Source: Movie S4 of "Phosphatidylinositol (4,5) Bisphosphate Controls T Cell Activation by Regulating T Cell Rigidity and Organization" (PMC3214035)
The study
The authors use primary mouse T cells (5C.C7 TCR transgenic, primed in vitro) activated by antigen presenting cells (APCs) to study where the membrane lipid PIP2 is made and what it does in T cell activation. They change the levels of PIP5K enzymes, which generate PIP2, and film live cells.

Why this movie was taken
It is a representative interaction from the set testing how extra PIP5K affects PIP2 location. The T cell expresses PLCδ PH-GFP, a sensor that binds PIP2, plus non-fluorescent PIP5K γ87. The APCs are CH27 B cell lymphoma cells with 10 µM MCC agonist peptide. Time-lapse epifluorescence at 37°C, one time point every 20 s, played at 2 frames per second. The paper describes DIC on top and, below, a top-down maximum projection of GFP (21 planes, 1 µm apart) in rainbow false colour, blue low to red high. The frames seen here show only a grey, DIC-like view, so the GFP panel may be absent. No clock or scale bar is seen.

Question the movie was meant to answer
Where and when does the PIP2 sensor accumulate in a T cell with extra PIP5K γ87 as it meets an APC?

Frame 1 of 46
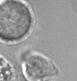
A T cell is about to read the surface of an antigen-presenting B lymphoma cell. The large, smooth, round cell is probably a CH27 APC displaying MCC peptide on MHC class II. The smaller, elongated cell is probably the 5C.C7 T cell, while the granular, vacuole-rich cell beside it could be another APC or a cell in poor health.

When the T cell receptor binds its peptide, a T cell normally spreads actin-driven lamellae over the APC and builds an immunological synapse. PIP2 serves this process twice: it links the membrane to actin regulators and ERM proteins, and it is the substrate that PLCγ1 cleaves into IP3 and DAG and that PI3K converts to PIP3. PIP5Ks make PIP2 from PI4P, so extra PIP5K γ87 tests whether the enzyme changes where PIP2 builds up. The PLCδ PH sensor would report that, but no GFP signal is shown here, so PIP2 location cannot be judged.

For now the putative T cell and the large APC are uncoupled, with clear medium between them. The T cell is already polarised: one end tapers to a point, and a soft, out-of-focus protrusion, possibly a lamella, extends from the opposite side near the APC. A single frame cannot show which end leads.

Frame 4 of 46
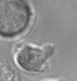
The T cell is closing on the APC and remodelling its cortex, but it has not yet built a synapse. Over about 60 s its body shifts toward the APC by more than the APC itself moves, and the thin protrusion already facing the APC persists, so that by now its tip reaches the APC's edge. That side therefore probably leads, with actin-driven lamellae probing the surface; actual contact is hard to confirm against the bright halo at the APC's rim.

The tapered end was not a stable rear. The cell looks rounder within 20 s, though a focus change may exaggerate this, then a thin projection on its flank, at about a right angle to the line toward the APC, gives way to a broad, blunt lobe. This could be a second lamella or a bleb; its sideways position makes a re-forming uropod less likely. Protrusion at both front and flank, with no wide, flattened interface, suggests scanning rather than full TCR-driven spreading. The APC stays round and largely passive.

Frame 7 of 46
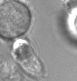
The T cell now engages the APC head-on and reorganises around one front-to-rear axis. It first loses the side lobe and rounds up within about 20 s, and its near side comes up against the APC. A small taper then appears on the far side, and by the end the cell is stretched away from the APC. The vanished lobe was therefore probably a bleb or passing protrusion, not the re-forming uropod suggested earlier.

The dark, rounded body near the contact is probably the nucleus, with granular cytoplasm behind it. That is the layout of a migrating T cell, in which actin pushes at the front and myosin II contracts the rear. The contact remains narrower than the cell is long, so adhesion, perhaps LFA-1–ICAM-1, and early TCR signalling are plausible, but a mature, spread synapse is not yet evident. The bright cap at the contact is probably refraction or a focus shift, and does not report PIP2.

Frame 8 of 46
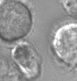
The T cell keeps its front against the APC while its rear retracts, so within 20 s the stretched cell becomes a shorter, broader ovoid and the tapered tail gives way to a blunt end. Myosin II contraction or loss of rear adhesion probably drives this. In other T cells, TCR-triggered calcium rise stops migration and rounds the cell, but a normal crawling cycle would look much the same here. The presumed nucleus stays near the contact, so the front-to-rear layout persists. The interface has not clearly widened, so the synapse still looks immature. The bright cap shrinks to a thin rim without a matching change in the contact, which supports reading it as optical.

Another large cell, probably a second APC, moves closer and comes into focus, revealing a fringed edge that suggests microvilli or small ruffles. Such a large shift in 20 s fits passive settling or drift better than crawling, and it does not touch the T cell.

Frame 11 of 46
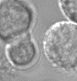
The T cell now forms a tight cell couple with the APC, the first clear sign of full spreading in this movie. Within 20 s it pushes a small, rounded lobe into the APC while its rear keeps rounding. Over the next 40 s that narrow bridge widens into an interface nearly as broad as the T cell, and the APC's facing side is pushed in by roughly a seventh of the APC's radius. TCR-triggered actin polymerisation, with LFA-1 adhesion, probably drives the push and the spread. The indentation appears about 40–60 s after the cells came together; in force-probe work, T cells touching an anti-CD3 bead began an actin-driven push after about 45 s (PMC3091878). Because the cell rounds up and broadens its contact without growing a new tail, a stop response now looks likelier than the crawling cycle I left open.

A pale, fairly smooth zone lies between the APC and the rounded, darker cell body, so the front is probably lamellar cytoplasm, with the nucleus now set back. In other 5C.C7 T cells on CH27 APCs, a transient actin-rich lamellum reaches several micrometres into the T cell in the first three minutes and holds the PLCδ PH sensor (PMC4523204). This zone is therefore where the sensor might be expected, but it is not visible here.

The second APC shifts closer still but does not touch the T cell.

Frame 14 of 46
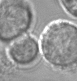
The T cell moves from pushing into the APC to holding a compact, close contact. For the first 40 s the APC's face stays dented; over the next 20 s the dent shrinks by more than half, the pale front zone thins, and the cell body broadens behind it. The APC flattening I noted was therefore transient, probably caused by the T cell's protruding front. Loss of that protrusion fits actin-driven spreading giving way to myosin II contraction that draws the cell body up to the interface, although a focus shift could also thin the pale zone. T cells on anti-CD3 beads likewise switch from pushing to retraction and pulling (PMC3091878). The broad interface persists and no tail regrows, which supports the stop response, but full TCR activation is still inferred.

Meanwhile the second APC closes the gap and comes up against the T cell's flank. It was already approaching before they met, so drift is likelier than pulling by the T cell. The flank stays rounded, with no visible lamella or flattening there, so the T cell remains oriented to the first APC. Early polarisation toward that APC probably leaves the flank less ready to spread.

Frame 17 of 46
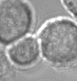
The T cell now seems to engage both APCs at once. Its first interface matures: the pale zone narrows and the T cell's edge draws out into corners at both ends, until a straight, tight boundary spans almost its full width. This fits spreading at the rim while the cell body is pulled up behind it, the continued synapse consolidation inferred earlier.

The flank stays rounded for about 40 s, then flattens against the second APC within 20 s, and the T cell becomes wedge-shaped. This corrects my suggestion that the flank was less ready to spread. Drift could press the cells together, but the second APC's edge is also drawn into a corner near the three-cell junction, and the bright boundary there breaks. Adhesion, probably LFA-1–ICAM-1, with local actin protrusion or pulling is therefore plausible. In other work, T cells can form more than one synapse. Shape alone cannot show whether TCR signalling or PIP2 is divided between these contacts.

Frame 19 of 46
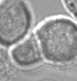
The T cell is committing more of its surface to the second APC, so that contact now looks like active spreading rather than passive pressing. Over 40 s the T cell extends into the cleft between the two APCs, and its opposite corner also reaches along the second APC. The second interface lengthens at both ends by roughly half, while the APC itself moves little. Actin-driven protrusion at the rim, held by integrin adhesion, would explain this. TCR engagement by MCC peptide there is plausible but unseen.

By the end, a streaked band lies between the T cell body and this interface. It could be lamellar cytoplasm like that seen at the first contact, or an interface tilted through the focal plane.

The first synapse persists, but its outer corner draws inward and the cell body shifts toward the second APC. The T cell is probably sharing, not switching, its engagement; whether PIP2 follows cannot be seen.

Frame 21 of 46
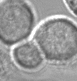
The T cell now draws back from the cleft and rounds up while keeping both contacts, so the expansion along the second APC that I read as growing commitment was at least partly transient. Within 20 s its tip between the APCs withdraws and the streaked band at the second interface disappears. Over the next 20 s its free side becomes a smooth dome bulging away from both partners. Both interfaces shorten by roughly a quarter, but the second stays straight and close. This fits thin lamellar edges retracting as myosin II tension gathers the cortex, although a focus change could also remove the band.

The second APC fills the vacated space, its edge sliding toward the three-cell junction as the first APC moves slightly closer. Adhesion may let the retracting T cell tug the APC membrane along, or the APCs may simply squeeze the T cell out. In other T cells, synapses contract after initial spreading. Whether PIP2 falls as these edges withdraw cannot be seen.

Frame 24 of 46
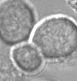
The T cell holds on to both APCs but continues to round up, so its second synapse becomes less spread. Within 20 s its straight boundary with the second APC turns uneven and bows outward from the T cell. Over the next 40 s this contact stays close but shortens slightly, and the T cell's free dome shifts outward by about a tenth of its diameter.

This fits weaker actin-driven spreading, with cortical tension rounding the cell while integrin adhesion probably keeps it attached. The two APCs now converge only slightly, mainly beside the three-cell junction, and less than over the previous 40 s. Squeezing by the APCs, which I left open in my last note, therefore explains this outward shift less well than rounding by the T cell itself, though a tilt of the interface could add to the curve. The first contact remains broad, with its outer corner nearly fixed, so it probably anchors the cell. No tail or new lamella appears, so the T cell is still arrested rather than crawling away.

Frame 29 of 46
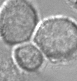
The T cell re-tightens and re-extends its second synapse, so the rounding I read last time as weakening spread was only a pause. The uneven, bowed boundary becomes a straight band by about 40 s, then a thin, sharp line over the next 40 s. The T cell's outer corner draws out along the second APC, lengthening the contact by roughly 15%. Renewed actin-driven spreading with integrin adhesion pulling the two membranes together is plausible, although a tilted interface turning upright in focus could sharpen it too. By the end the line curves slightly again near that corner, so this synapse is still dynamic.

The first contact barely changes, in keeping with an anchoring role. Meanwhile the first APC moves in until the two APCs lie close along a long border, and the three cells meet in a Y-shaped junction. The T cell's dome is not pushed further out, which weakens the squeezing idea. It grows no tail, so it remains arrested between two partners.

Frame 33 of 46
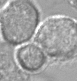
The T cell cannot hold its second synapse as tightly spread as before, so the re-tightening in my last note was transient. Within 20 s the thin, sharp boundary with the second APC broadens, and by about 60 s it is uneven. Meanwhile the T cell's apex widens into a pale, pointed zone filling the three-cell junction, then rounds off again in the last 20 s, as does the corner along the second APC. The cell ends as a compact ovoid, still close to both partners.

Repeated extension and withdrawal over tens of seconds suggests actin-driven protrusion at the rim alternating with myosin II contraction, while integrins probably keep the cells attached. A tilting interface could also blur the line. PIP2 turnover could tune this balance, but the sensor is not visible.

The first contact stays broad with its outer corner intact, still the likelier anchor. The T cell and first APC shift slightly together, as expected if attached, and no tail forms.

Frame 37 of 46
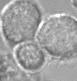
The T cell loosens its hold on the second APC while settling more closely against the first, so the two synapses are no longer evenly maintained. Over about 60 s it becomes a wedge again, with a straight side along the second APC and its apex back in the three-cell junction. In the next 20 s it rounds up and a notch opens at the outer end of that contact, which shortens by roughly a third. Cortical myosin II tension overcoming weaker integrin adhesion would explain this peeling, although a focus change or the APC shifting could exaggerate it.

The first contact behaves differently: its outer corner rounds off, yet the T cell's top domes into the first APC, whose lower side broadens over it toward the junction. This supports the anchor role, but shows that it does not depend on a fixed corner. Stronger adhesion there is plausible, perhaps with more TCR signalling; PIP2 distribution remains unseen. With no tail, the T cell still looks arrested.

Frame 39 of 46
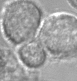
The T cell re-seals its second synapse and then partly peels again, so the uneven hold I described is a fluctuation, not steady detachment. Within 20 s the notch closes and the T cell lies straight along the second APC. In the next 20 s its outer side rounds off and the gap reopens, while its apex stays pressed into the three-cell junction, where the boundary is hardest to trace. Integrin adhesion probably persists at the inner end while rim protrusion and myosin II tension compete at the outer end.

The T cell's dome against the first APC flattens into an oblique, close border, and a pale corner re-forms at that contact's outer end, probably a small lamella renewing the spread. The free side draws in as the cell shifts toward its partners, which fits contraction against two attachments, though the lost pale rim there suggests a focus change that exaggerates the shrinkage. No tail forms; PIP2 remains unseen.

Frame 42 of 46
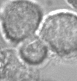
The T cell keeps both partners but narrows its hold on the second APC to the inner end, beside the three-cell junction. Within 20 s its apex draws into a point there, making a teardrop, and over the next 40 s the point shortens and the cell rounds without getting wider. Meanwhile the second APC's lower edge pulls back from the T cell's outer side, so the gap widens instead of re-sealing, with granular fragments or small ruffles inside it. The T cell's cortical tension probably helps, but here the APC itself moves, so its drift or rounding may peel the contact more than the T cell does.

Against the first APC, a pale band widens ahead of the granular cell body, resembling the lamellar front at the start of coupling. Renewed actin-driven spreading at this anchor is plausible, but the rims of all the cells thicken together, so a focus shift could be revealing a tilted interface. A blurred, granular cell now shows a thin edge that reaches the T cell's outer side near the first APC. It may touch the T cell or only lie above or below it; the T cell does not flatten there, so this is not a third synapse by shape. The T cell moves slightly with its partners and grows no clear tail, so it still looks arrested.

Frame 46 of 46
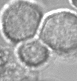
The T cell re-seals its second synapse and ends the movie spread against both APCs. In the first 20 s the open gap narrows to a thin boundary along the second APC. By about 60 s this runs straight from the three-cell junction to the outer corner, and it persists with slight shortening. The peeling in my last note was therefore reversible, another cycle of rim protrusion against cortical tension, with integrins probably holding the inner end.

At the first APC, the pale band thins over about 40–60 s as the two facing sides straighten. This fits a lamellar front being drawn in as the cell body moves up, as in early consolidation, although a tilted interface coming upright in focus could sharpen both borders. The T cell broadens by only about a tenth, so re-sealing comes mainly from its edge and the second APC closing together, not from spreading of the whole cell. Its side away from the two APCs stays rounded without a tail, even where the granular cell lies against or beneath it, so arrest lasts to the end, about 15 minutes after the first frame. Whether PIP2 concentrates at either synapse remains unanswered here, because the sensor is never shown.

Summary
T cells find antigen by crawling over APCs. When the T cell receptor binds peptide–MHC, actin-driven spreading and integrin adhesion normally turn a touch into a synapse. PIP2 supports this by linking membrane to cortex and feeding PLCγ1 and PI3K.

Here the putative T cell starts polarised and separate from the first APC (0 min). It reaches that APC by about 1–2 min, retracts its rear, dents the APC by 2.7 min, and by 3.3 min has spread a broad interface with a pale, lamella-like front. It then draws its body up to the contact and grows no lasting tail, which suggests a stop response.

A second APC, probably drifting, meets its flank by about 4.3 min, and the T cell flattens against it by 5.3 min. From then until 15 min it keeps both partners. The first contact is the steadier one, while the second repeatedly lengthens, rounds off and re-seals, probably through rim protrusion competing with myosin II tension. Late on, a blurred granular cell also lies against or beneath the T cell's outer side, without flattening it.

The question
This movie, as shown, does not answer it. The PLCδ PH-GFP panel is absent, so no frame shows where or when the PIP2 sensor accumulates. Cell shape cannot stand in for it.

The frames do give the timing against which sensor data could be read: approach and first touch (frames 4–7), full coupling to the first APC (frames 9–11), and engagement of the second (frames 14–17). In other 5C.C7 T cells on CH27 APCs, the same sensor sits mainly in a deep, transient lamellum during the first three minutes of coupling (PMC4523204), so the pale front (frames 10–14) is the first place to check. Another T cell type differs: in cytotoxic T cells, PI(4,5)P2 falls at the synapse within 2 min (PMC6162341). The effect of PIP5K γ87 cannot be judged from this one cell, and the T cell's identity is itself inferred from size and behaviour.

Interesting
1. The T cell holds two APCs for about 10 min (frames 17–46). It may divide TCR signalling and PIP2 between two synapses. I am fairly sure of the close apposition, unsure of signalling. Crowding alone may explain it, since two other movies of the set (S1, and S13 with γ90) also show a T cell touching more than one large cell. Image the sensor with a calcium or TCR reporter, using one APC without peptide.

2. The second contact fluctuates over tens of seconds, while the first is steadier (frames 19–46). The first may hold more integrin or signalling. Confidence is moderate, since focus shifts and APC movement contribute. Film F-actin, myosin II and LFA-1 in 3D, inhibit myosin II or block LFA-1, and compare cells with and without γ87.

3. The T cell's front dents the first APC for about 80 s (frames 9–13); most of the dent is gone by frame 14 and the APC is round by about frame 18. This resembles the push, then retraction and pull, that T cells exert on anti-CD3 beads (PMC3091878). Confidence is moderate for the dent and low for the forces. Measure force by traction or micropipette assays, with actin inhibitors, and label the APC membrane.

